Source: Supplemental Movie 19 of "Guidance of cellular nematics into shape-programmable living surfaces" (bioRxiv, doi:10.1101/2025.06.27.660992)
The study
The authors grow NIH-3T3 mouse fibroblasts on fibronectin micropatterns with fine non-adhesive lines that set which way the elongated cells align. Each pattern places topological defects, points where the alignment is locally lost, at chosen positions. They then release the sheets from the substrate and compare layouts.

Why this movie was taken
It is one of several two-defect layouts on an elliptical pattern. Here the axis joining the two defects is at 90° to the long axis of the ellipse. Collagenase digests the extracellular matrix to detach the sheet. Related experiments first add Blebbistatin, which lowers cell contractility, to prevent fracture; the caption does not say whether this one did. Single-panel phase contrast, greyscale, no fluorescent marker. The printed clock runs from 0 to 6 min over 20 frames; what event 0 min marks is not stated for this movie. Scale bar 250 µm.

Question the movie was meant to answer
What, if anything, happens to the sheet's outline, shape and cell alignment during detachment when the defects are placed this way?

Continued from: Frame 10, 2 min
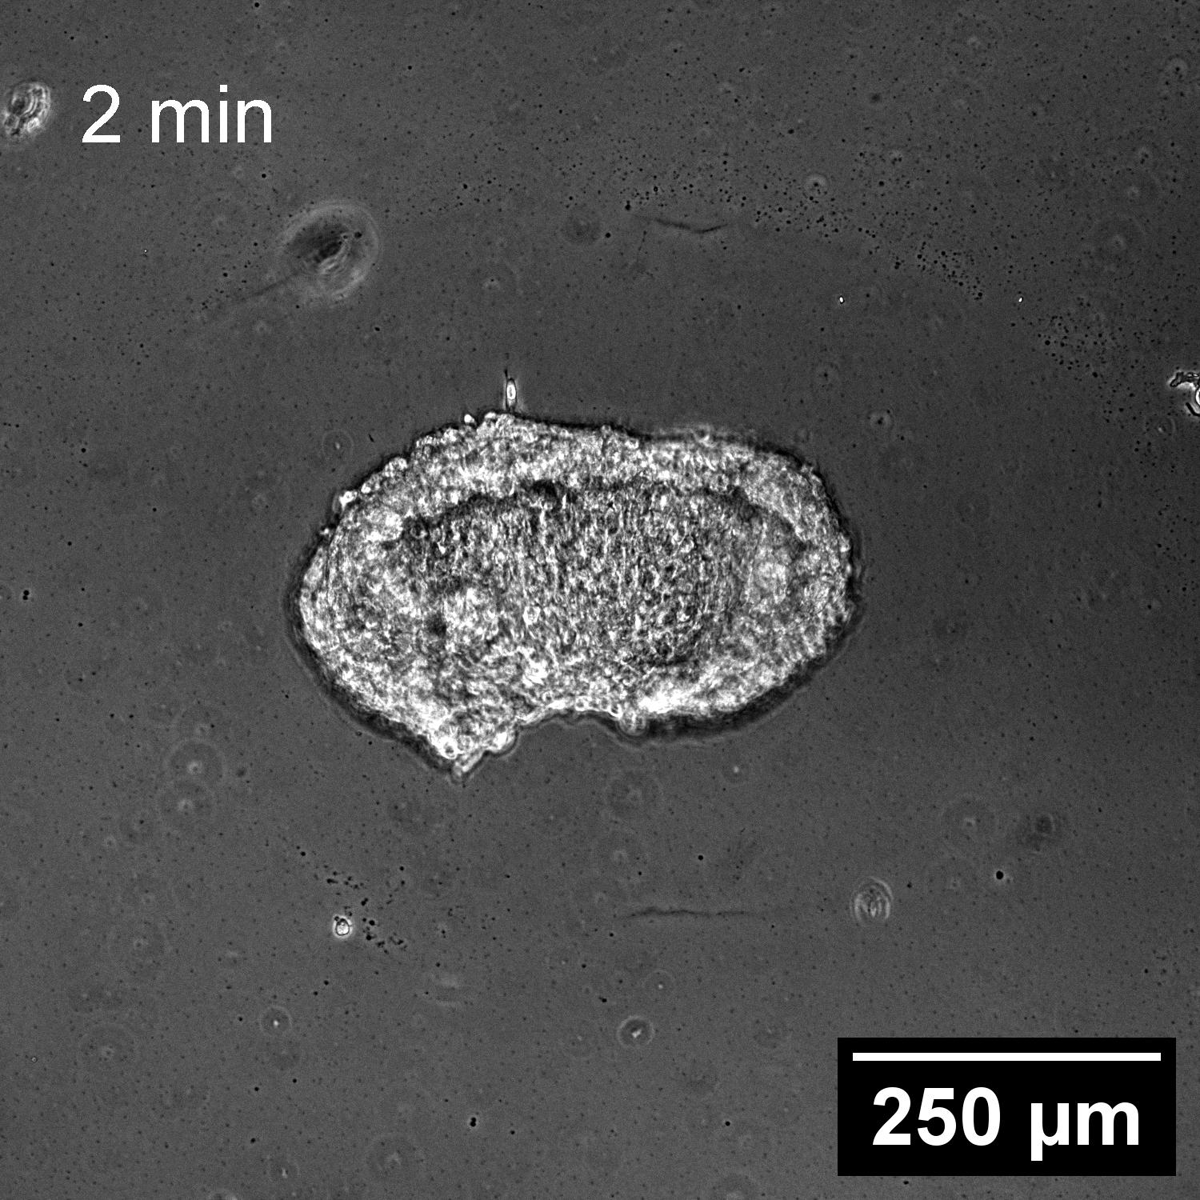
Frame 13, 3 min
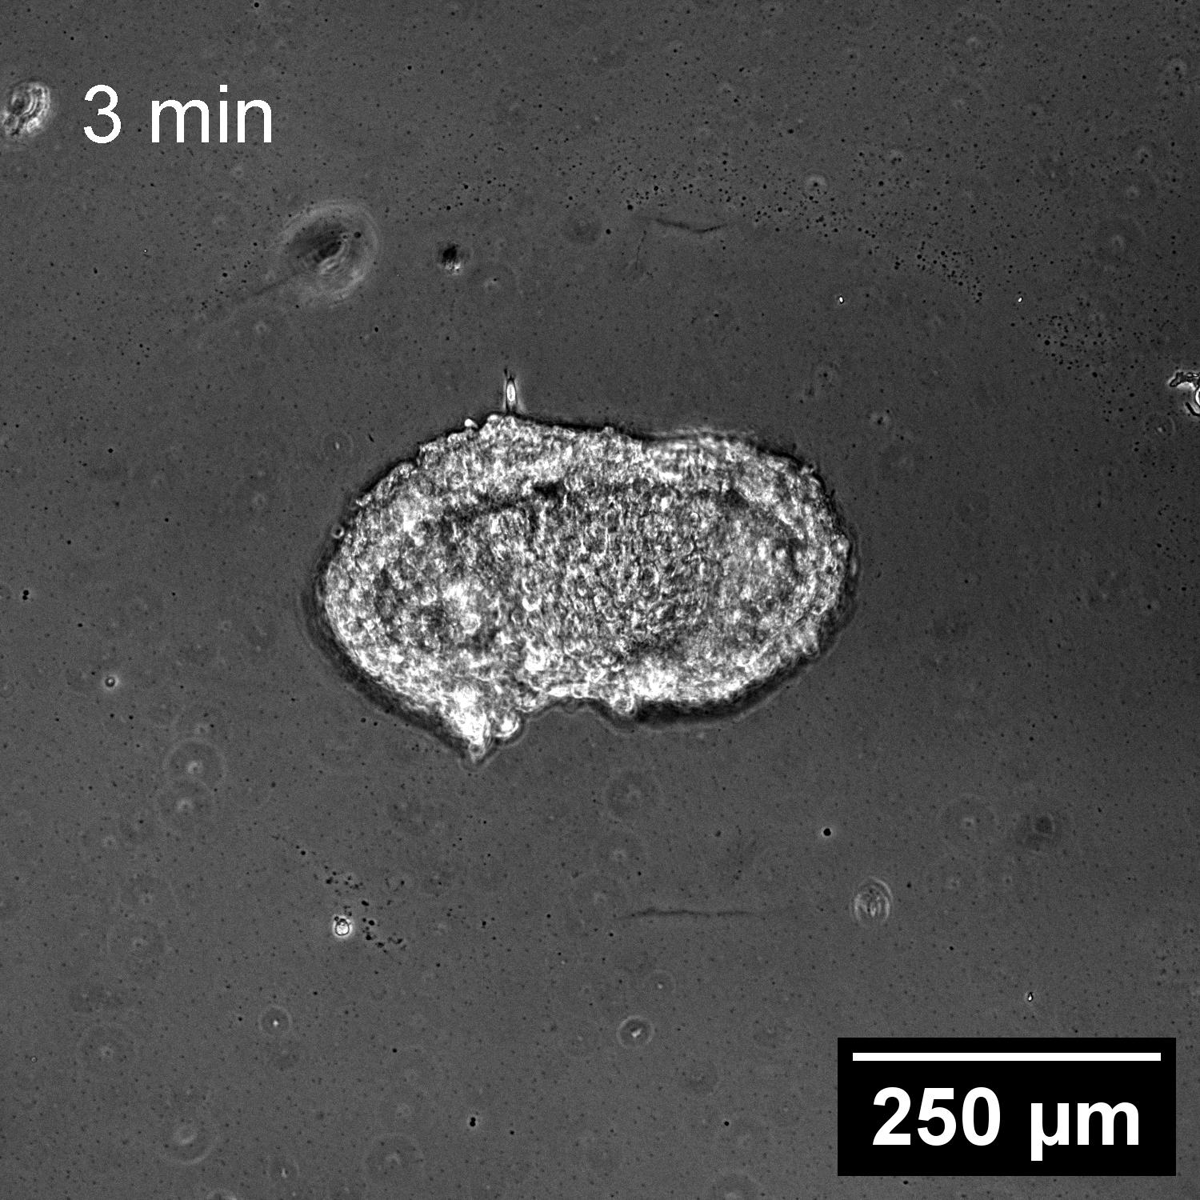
The sheet is still contracting as one body, but slowly, losing about 4–5% of its length (to roughly 430 by 280 µm). Most of the lengthwise loss comes from the left end, which pulls in by nearly 20 µm while the right end shifts only slightly. The pointed lower-left corner also retreats up and inward, accounting for most of the short-axis loss, so any tether there is probably yielding gradually rather than snapping.

The upper margin stays nearly fixed beneath the stationary spindle-shaped cell, which may be a remaining anchor. The wider dark border along the lower-left flank suggests that this edge is thickening or lifting.

The notch persists with only slight further narrowing, keeping the bean shape. Short-axis alignment is still traceable in the central cells, but their texture is now more rounded and granular, consistent with compaction, partial cell rounding or a tilted focal plane. No tear is visible, so cell-cell connections still carry the load.

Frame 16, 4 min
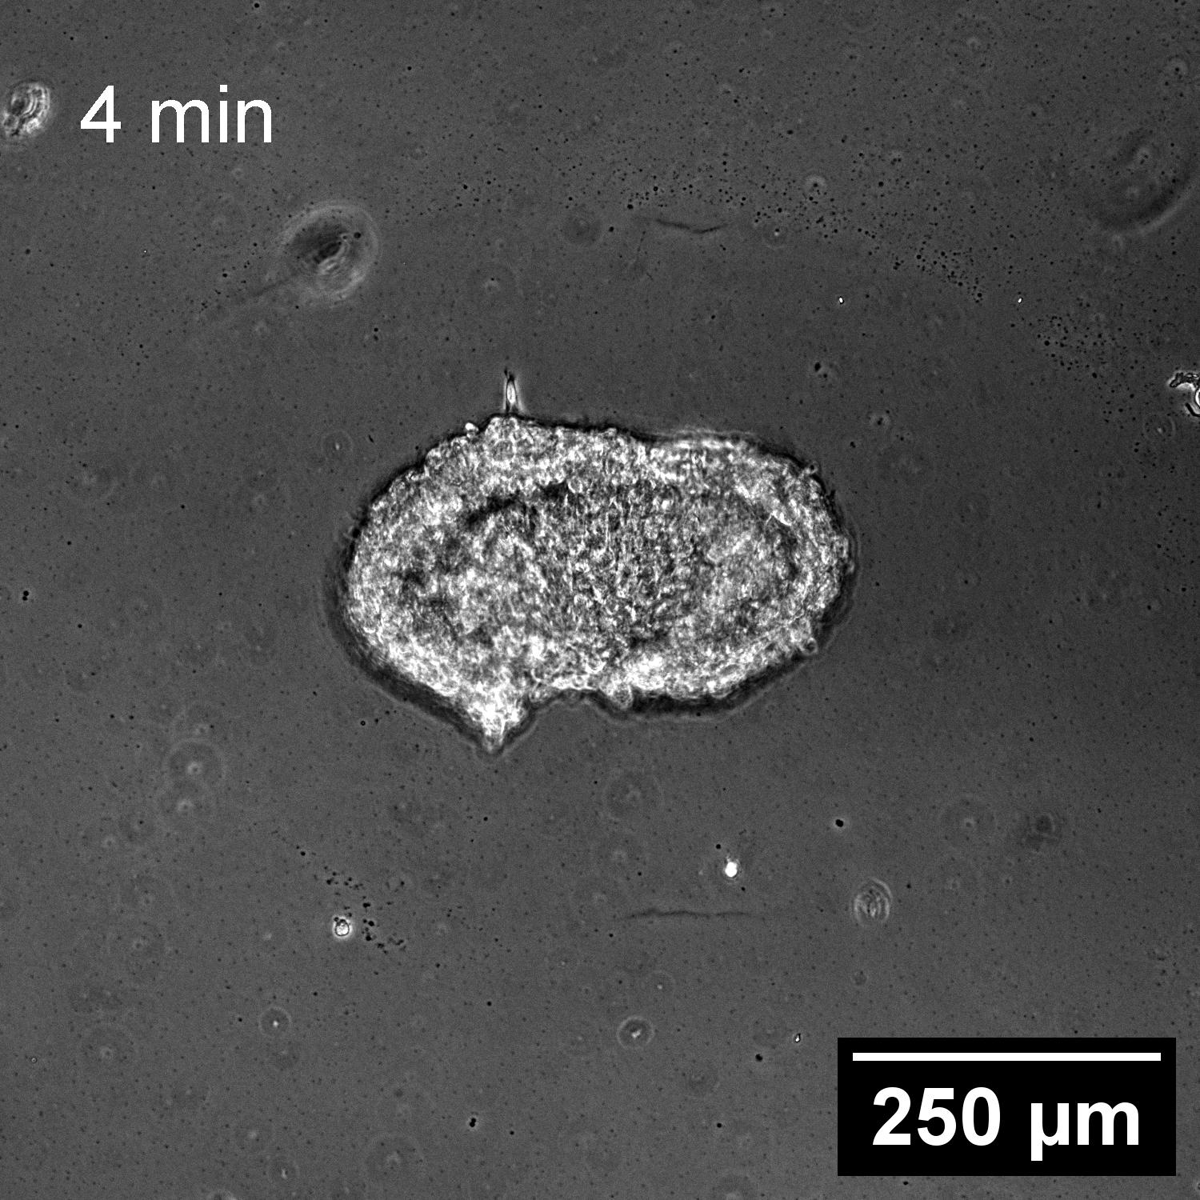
The sheet is still contracting slowly, now almost entirely through its left half. That end pulls in by another 20 µm or so while the right end and its inner fold stay put, shortening the sheet by about 6% to roughly 405 µm. The short axis loses only 2–3%. The right half has probably approached a balance between remaining tension and compacted tissue, or is held by residual adhesion; the upper margin also stays fixed beneath the spindle-shaped cell.

The lower-left corner is dragged inward with the left end, and the rounded cells beside it merge into its pointed tip or tuck beneath it. The notch hardly deepens, but its mouth narrows as this corner approaches the opposite lip, so the bean shape persists.

A few short-axis streaks remain near the upper middle, but the central texture is no more ordered than a minute ago: most of it is granular, with only a weak bias toward the short axis. Compacted, partly rounded cells are therefore as likely as focus to explain it. Complete loss of alignment cannot be claimed, because layers overlap here. No tear is visible.

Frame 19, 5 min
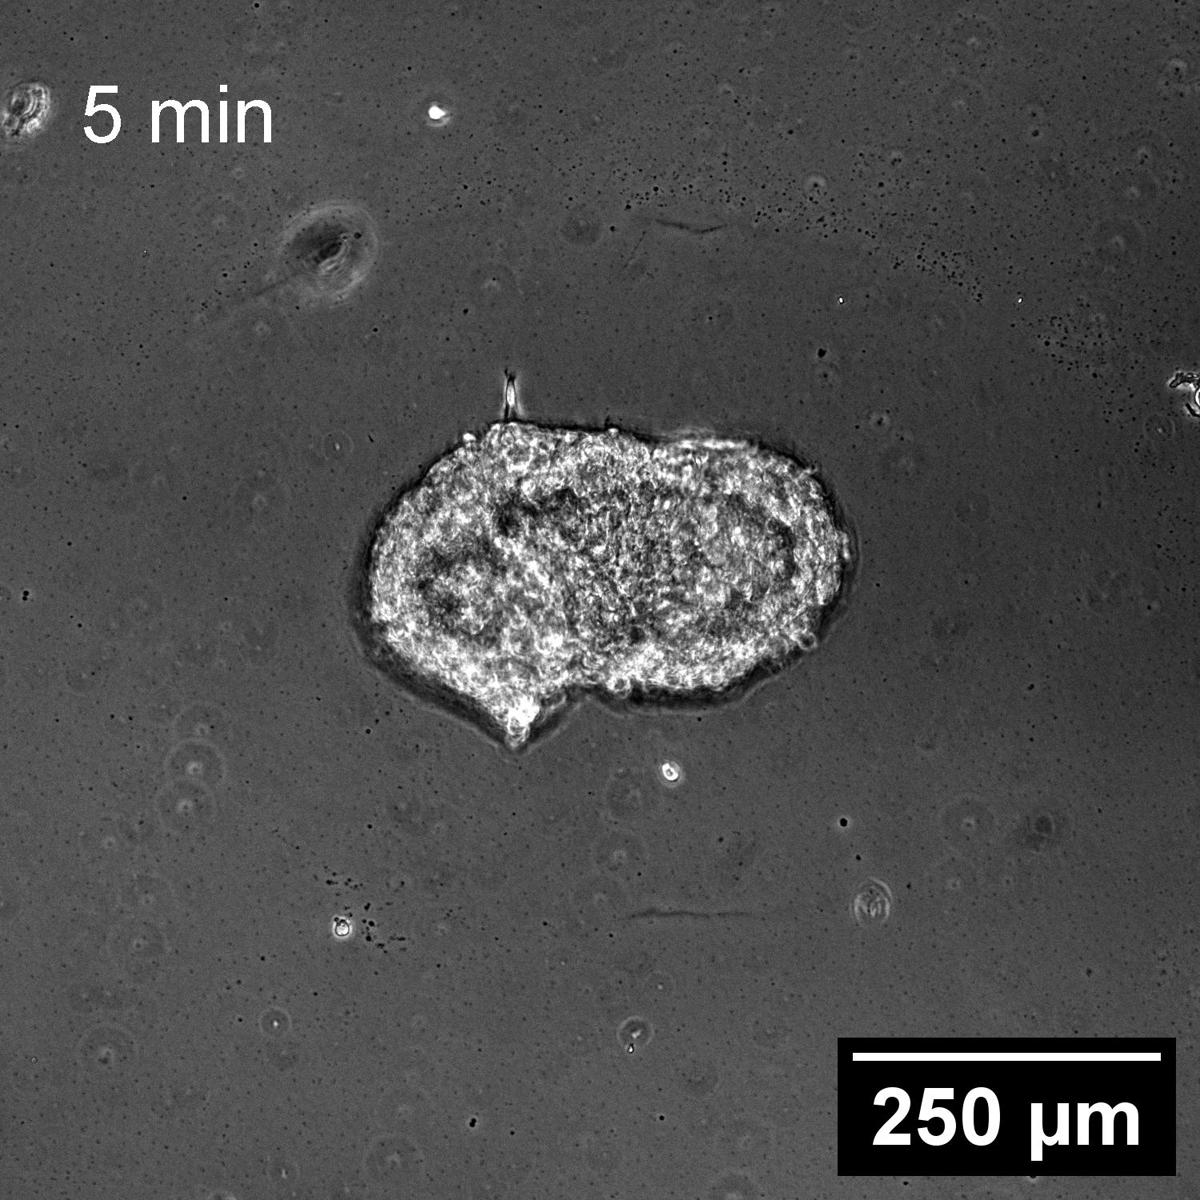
The sheet is still contracting slowly, and the asymmetry persists: its left end pulls in by nearly 20 µm while the right end stays almost fixed. Length falls about 5%, to roughly 385 µm, while the short axis changes little. A steady creep like this fits either continued myosin pull against compacted tissue or slow viscous relaxation of the released sheet and its matrix; the movie cannot separate them.

The lower-left corner travels 15–20 µm toward the middle but barely rises, so it is being carried sideways with the left half. Its approach to the opposite lip narrows the notch further without deepening it much, so the lower defect region now looks more like a closing fold than an advancing indentation. Inside, the crease at the upper left shifts toward the centre and an oblique bright ridge sets off a darker pocket at the left end, probably tissue buckling or overlapping.

Short-axis streaks are almost gone from the central texture. Overlapping layers and focus limit what can be seen, so weakened alignment is likely but complete loss cannot be inferred. No tear is visible.

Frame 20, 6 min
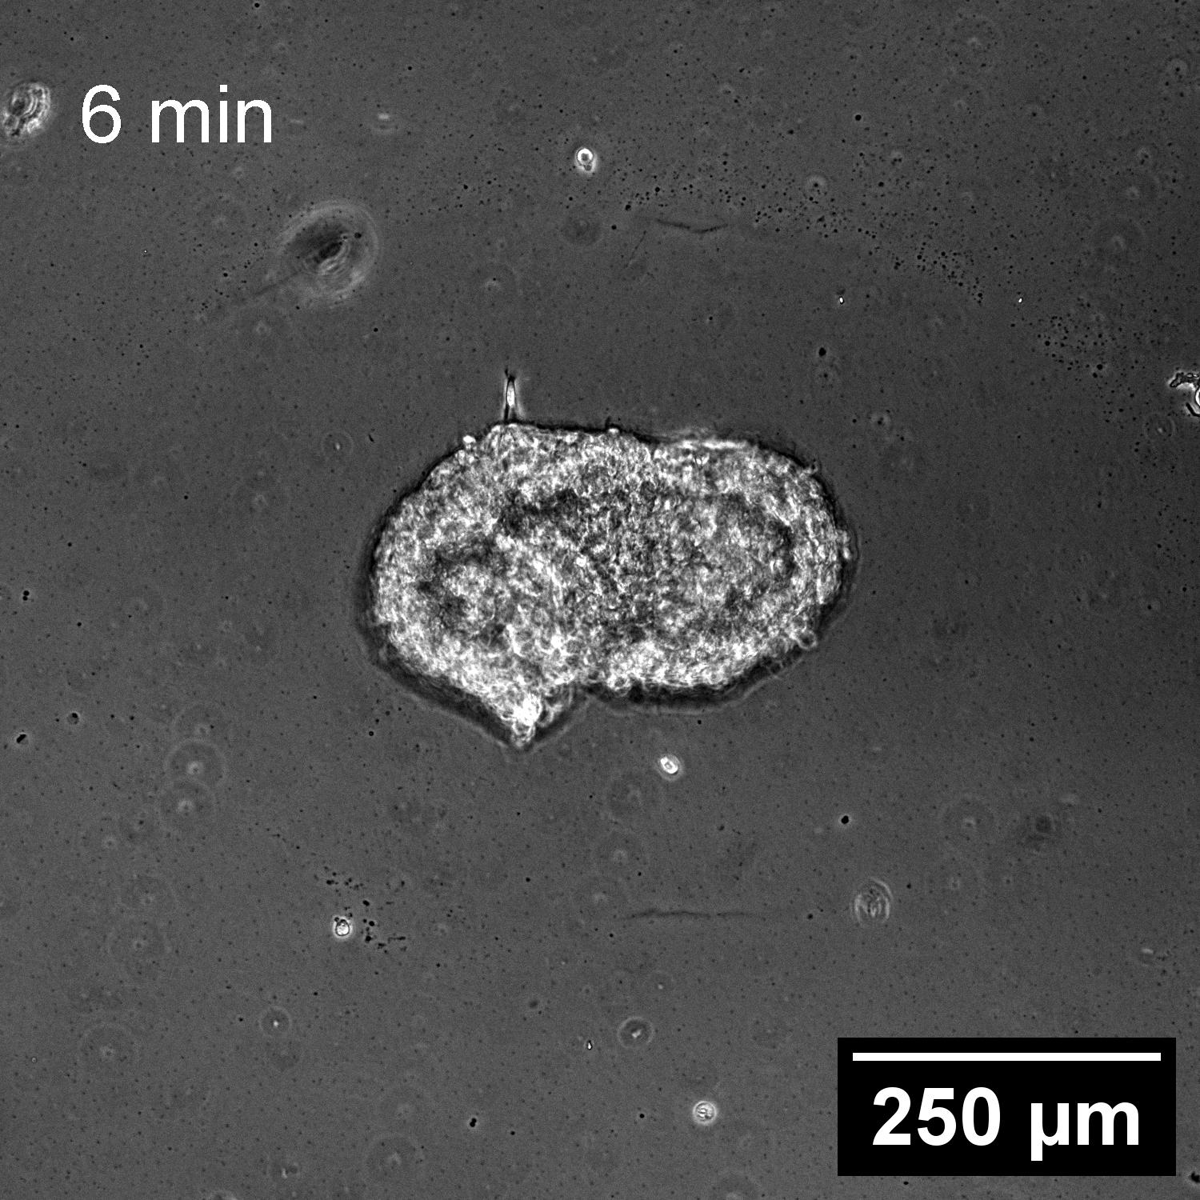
The sheet is still contracting, not yet at rest. Its left end pulls in by only 3–5 µm, leaving it roughly 380 by 260 µm, but this is a single step of about 20 s rather than the minute covered before. Projected area falls by about 1.5%, much as in the preceding step and about half the rate a minute earlier, so the system is slowing without having stopped. The right end and upper margin stay put, perhaps held by residual attachments or by compacted tissue.

The pointed lower-left corner follows the left end by a few micrometres toward the opposite lip, with rounded cells crowded in the fold between them. The oblique ridge and dark pocket inside barely change over so short a step.

The overall length and height both end at roughly 45% of their starting projected size, but the protruding corner inflates the height. Across the line joining the defects the sheet narrows to about 36% of its starting width, so shortening along the central cells did outlast the first contraction; folding contributes, so this is not pure cell shortening. The ellipse became a compact bean, indented mainly at one defect region, without a visible tear. Final cell alignment cannot be judged, and this movie alone cannot show that defect placement caused the shape.

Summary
This confluent fibroblast sheet is a contractile nematic: aligned cells pull on fibronectin and, once freed, on each other. Initially it is spread at about 850 by 565 µm, with central cells along the short axis, converging near both intended defects. Once it detaches, stored tension, perhaps with ongoing myosin pull, shrinks it to about 580 by 350 µm while the clock still reads 0 min. The short axis shortens more at first, as expected if tension is strongest along the central cells. The rim turns inward and the lower defect region becomes a notch. From 1 to 2 min the ends fold and the central alignment weakens, giving a bean about 450 by 295 µm. From 3 to 5 min contraction slows and comes mainly from the left half, while the right end and upper margin hardly move. At 6 min the sheet measures about 380 by 260 µm and is still shrinking slowly. No tear is visible, so cell-cell connections, perhaps with remaining matrix, carried the load.

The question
The movie answers partly. Outline and shape change clearly: the smooth ellipse becomes a compact bean, persistently notched at the lower defect region (0, 2, 4 and 6 min frames). The upper region yields only slightly. Projected area falls to under a fifth. Length ends near 45% of its start but the width across the defect line near 36%, so the sheet ends modestly more elongated: the ratio from a fitted ellipse goes from about 1.5 to 1.7. These are projected sizes that include folding. The central cells keep a short-axis mean direction, but their texture loses most of its order between 0 and 1 min and has little left by 4 min; at 5–6 min overlap and focus hide what remains. Comparison supports a role for alignment: in Movie S9, also a two-defect ellipse, but with its central cells mainly along the long axis, contraction is first almost wholly lengthwise, and in the 30° layout (Movie S17) indentations lie near the rotated pattern's ends. The authors' simulation of this 90° layout (Movie S20) raises both ends and folds about the defect line, which resembles the end-folding here but is more symmetric. One sheet with extra misalignment, possible tethers and unknown Blebbistatin status cannot prove that defect placement caused the shape.

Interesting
1. Thin strands stay at the old outline beside both defect regions after release, through 6 min. Converging cells may build denser matrix or stronger adhesions there, or crease the soft substrate. Low confidence; they could be pattern features. Test by fibronectin, collagen and paxillin staining before and after release, with imaging of the bare substrate.

2. The freed rim turns inward around most of the sheet, then folds most at the ends. Rim cells parallel to the edge may shorten the margin and force curvature, as uneven alignment does in other 3T3 sheets [PMC13274700]; unequal tension between the two faces is the alternative. Inward turning is fairly certain; its cause and direction are not. Test with confocal side views of actin and phosphomyosin, and graded Blebbistatin.

3. A spindle-shaped cell inside the old footprint stays anchored above the upper margin from 1 to 6 min, while the lower-left corner draws to a point and lags. Uneven adhesion may steer the late asymmetry, or the misaligned patches may make the two halves contract differently. Moderate confidence in the fixed cell, low in its role. Test by laser-cutting suspected tethers, and by comparing replicate sheets mapped for alignment.

